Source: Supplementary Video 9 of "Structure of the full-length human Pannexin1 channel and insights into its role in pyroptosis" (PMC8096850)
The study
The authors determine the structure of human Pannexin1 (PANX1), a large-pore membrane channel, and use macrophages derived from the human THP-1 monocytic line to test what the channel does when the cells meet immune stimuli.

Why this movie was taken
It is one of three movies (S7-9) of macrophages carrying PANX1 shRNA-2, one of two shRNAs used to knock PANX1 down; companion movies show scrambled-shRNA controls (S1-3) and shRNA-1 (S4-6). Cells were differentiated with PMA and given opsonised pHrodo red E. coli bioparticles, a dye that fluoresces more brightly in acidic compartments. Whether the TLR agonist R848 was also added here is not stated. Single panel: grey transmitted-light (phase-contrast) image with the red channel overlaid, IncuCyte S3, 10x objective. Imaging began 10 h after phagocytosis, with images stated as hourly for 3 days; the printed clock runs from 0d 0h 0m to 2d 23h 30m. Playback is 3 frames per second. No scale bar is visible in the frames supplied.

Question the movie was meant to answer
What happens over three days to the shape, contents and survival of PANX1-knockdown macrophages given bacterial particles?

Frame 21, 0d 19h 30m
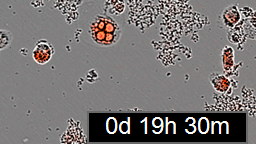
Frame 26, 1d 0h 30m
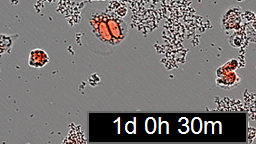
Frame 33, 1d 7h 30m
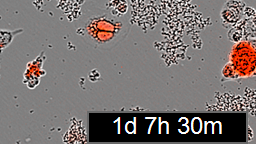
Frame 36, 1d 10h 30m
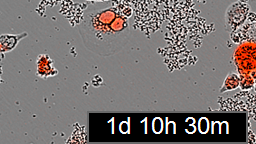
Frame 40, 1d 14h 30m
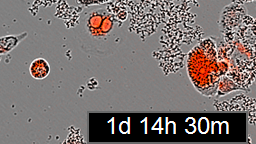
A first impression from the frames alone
Pairwise fusion runs four to three to two, then stops for about two days although the last two vacuoles stay pressed together. Seen in frames: four round vacuoles become three by 0d 21h30 and two by 1d 0h30, then a dark boundary persists to the end. The two stay similar in size and pHrodo-positive. Known: lysosome and phagolysosome number reflects a balance of HOPS/SNARE/Rab7-driven fusion and PIKfyve-dependent fission. Inference: the cell may lose fusion competence, fusion and fission may balance, or a barrier may lie between the vacuoles. The sudden arrest after two successful fusions in the same cell is unexplained by the background.

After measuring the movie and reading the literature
Two touching vacuoles stay unmerged for two days
In one macrophage with reduced PANX1, two pairs of bacteria-filled vacuoles merged within about four hours to leave two large ones, which then sat side by side unmerged for 47 hours; this may be no more than a long wait for a rare event, but four mergers are too few to be sure.

What could not be tested comes first. Fusion ability, membrane contact and lumen continuity need markers, higher resolution or photobleaching, and none is in these files. The scrambled control opened, S1, cannot serve: its main cell loses its red signal by about frame 16 without forming large vacuoles. So neither a cause nor a link to PANX1 is shown.

What is seen. One macrophage carrying PANX1 shRNA-2 and fed pHrodo-labelled bacterial particles gathers its red cargo into a few large vacuoles. Four sit in a square by about 18 hours. The left two merge between 20h30 and 21h30, the right two between 23h30 and 24h30, so each final vacuole is itself a merged pair. In 48 of 48 frames from 26 to 73, two separate bodies about 2 pixels apart remain, with no merged form in close-ups. The first reader saw this correctly, though the count covers only the largest vacuoles, and the pair is not frozen: summed area rises to about 246 square pixels, falls to 152 and partly recovers.

Does this need an arrest? The test is mergers per contact-hour, and it rests on four mergers in two cells. In shRNA-1 movie S5, a cell with one giant vacuole gave 2 mergers in about 88 contact-hours, one after about 15 hours of contact. At that rate, none in 47 hours has probability 0.34; pooling both cells gives about 0.2, and the direct before/after comparison 0.15. Against this, the cell's own early rate gives 0.04, or 0.09 with its uncertainty. All four mergers followed contacts much shorter than 47 hours, and S5 mostly pairs a giant with small neighbours, unlike this equal pair. The early contacts in S9 were counted by eye, and the pair was chosen because it did not merge. The comparisons disagree, so an arrest is neither shown nor excluded.

In print. The paper says knockdown cells fill with growing vacuoles and plots total fluorescence and cell size; what was read does not mention merging. Long contact without merging is known for macrophage vacuoles: hours of contact before a fusion of minutes, and adhering Leishmania vacuoles unfused for up to 11 days. Vacuole number as a fusion-fission balance is established. What remains new is one timed example.

Verdict. The sequence is real in one cell. A long wait for a rare event is the best explanation (about 55%); loss of fusion ability (about 25%) is the main rival. Minute-scale imaging of many pairs would settle the rate.

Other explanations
(1) Real fall in fusion ability, or membrane change with age or size (about 25%). FOR: 2 mergers in 3-4 h, then 0 in 47 h; P(none)=0.04-0.09 on the cell's own rate. AGAINST: before/after P=0.15; 1 of 1 other cell measured (S5) still merged large vacuoles at about 2d 9h. No fusion marker was imaged: untested.
(2) Physical spacer or docked state (about 9%). FOR: steady dark seam, slightly wider in frames 52-55 (2.5-2.8 px). AGAINST: the seam resembles the rim round vacuoles that later merged. Untested at membrane scale.
(3) Merging balanced by division between hourly frames (about 6%). FOR: correlated areas and brightness. AGAINST: 0 of 48 frames show a fused form; the 4 observed products stayed single.
(4) One constricted vacuole with a joined lumen (about 3%). AGAINST: separate origins and a continuous seam; photobleaching would be needed.
(5) Artefact such as depth overlap or repeated frames (about 2%). Only frame 74 appears repeated; the field changes between frames 61 and 62 but the pair is recognisable on both sides.

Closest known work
Nearest, PMC2998430 (passages opened): Leishmania vacuoles in macrophages. It cites time-lapse in which most zymosan phagosomes stayed in contact with large vacuoles for several hours before a fusion lasting minutes, and reports L. major amastigote vacuoles adhering to L. amazonensis vacuoles without fusing for up to 11 days. SAME: prolonged contact without merging in macrophage vacuoles. DIFFERS: live parasites, unlike vacuole types, no PANX1 knockdown. LEFT AS NEW: one timed example of two like, particle-filled vacuoles, each made by a merger, staying unmerged for 47 h.
PMC8610251 (passages opened): lysosome number and size set by fusion-fission balance; oxidants or imaging damage block coalescence under PIKfyve inhibition. DIFFERS: drug-induced, population measures.
PMC10803372, PMC11171791 (abstract openings only): vacuolation linked to impaired endolysosomal fission. PMC8863609 (abstract opening only): PANX1 in lysosomal leakage, not merging.

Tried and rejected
Lumen continuity from matching brightness (red excess r=0.92): focus and display are shared, so not used. Lumen mixing from dark specks: not identifiable between hourly frames. Seam darkness as a contact measure: dominated by the phase rim. Automatic area on frames 58, 66 and 68: mis-segmented one vacuole, left out. Individual S5 contacts were not tracked, only contacts per frame, so their number is unknown. Areas add up at mergers (110 to 113; 134 to 134; 249 to 269 px2, against 90, 106 and 212 for volume-conserving spheres): flattened vacuoles or later swelling, not resolvable without depth. S2, S3 and S6 were not opened (limit of five).

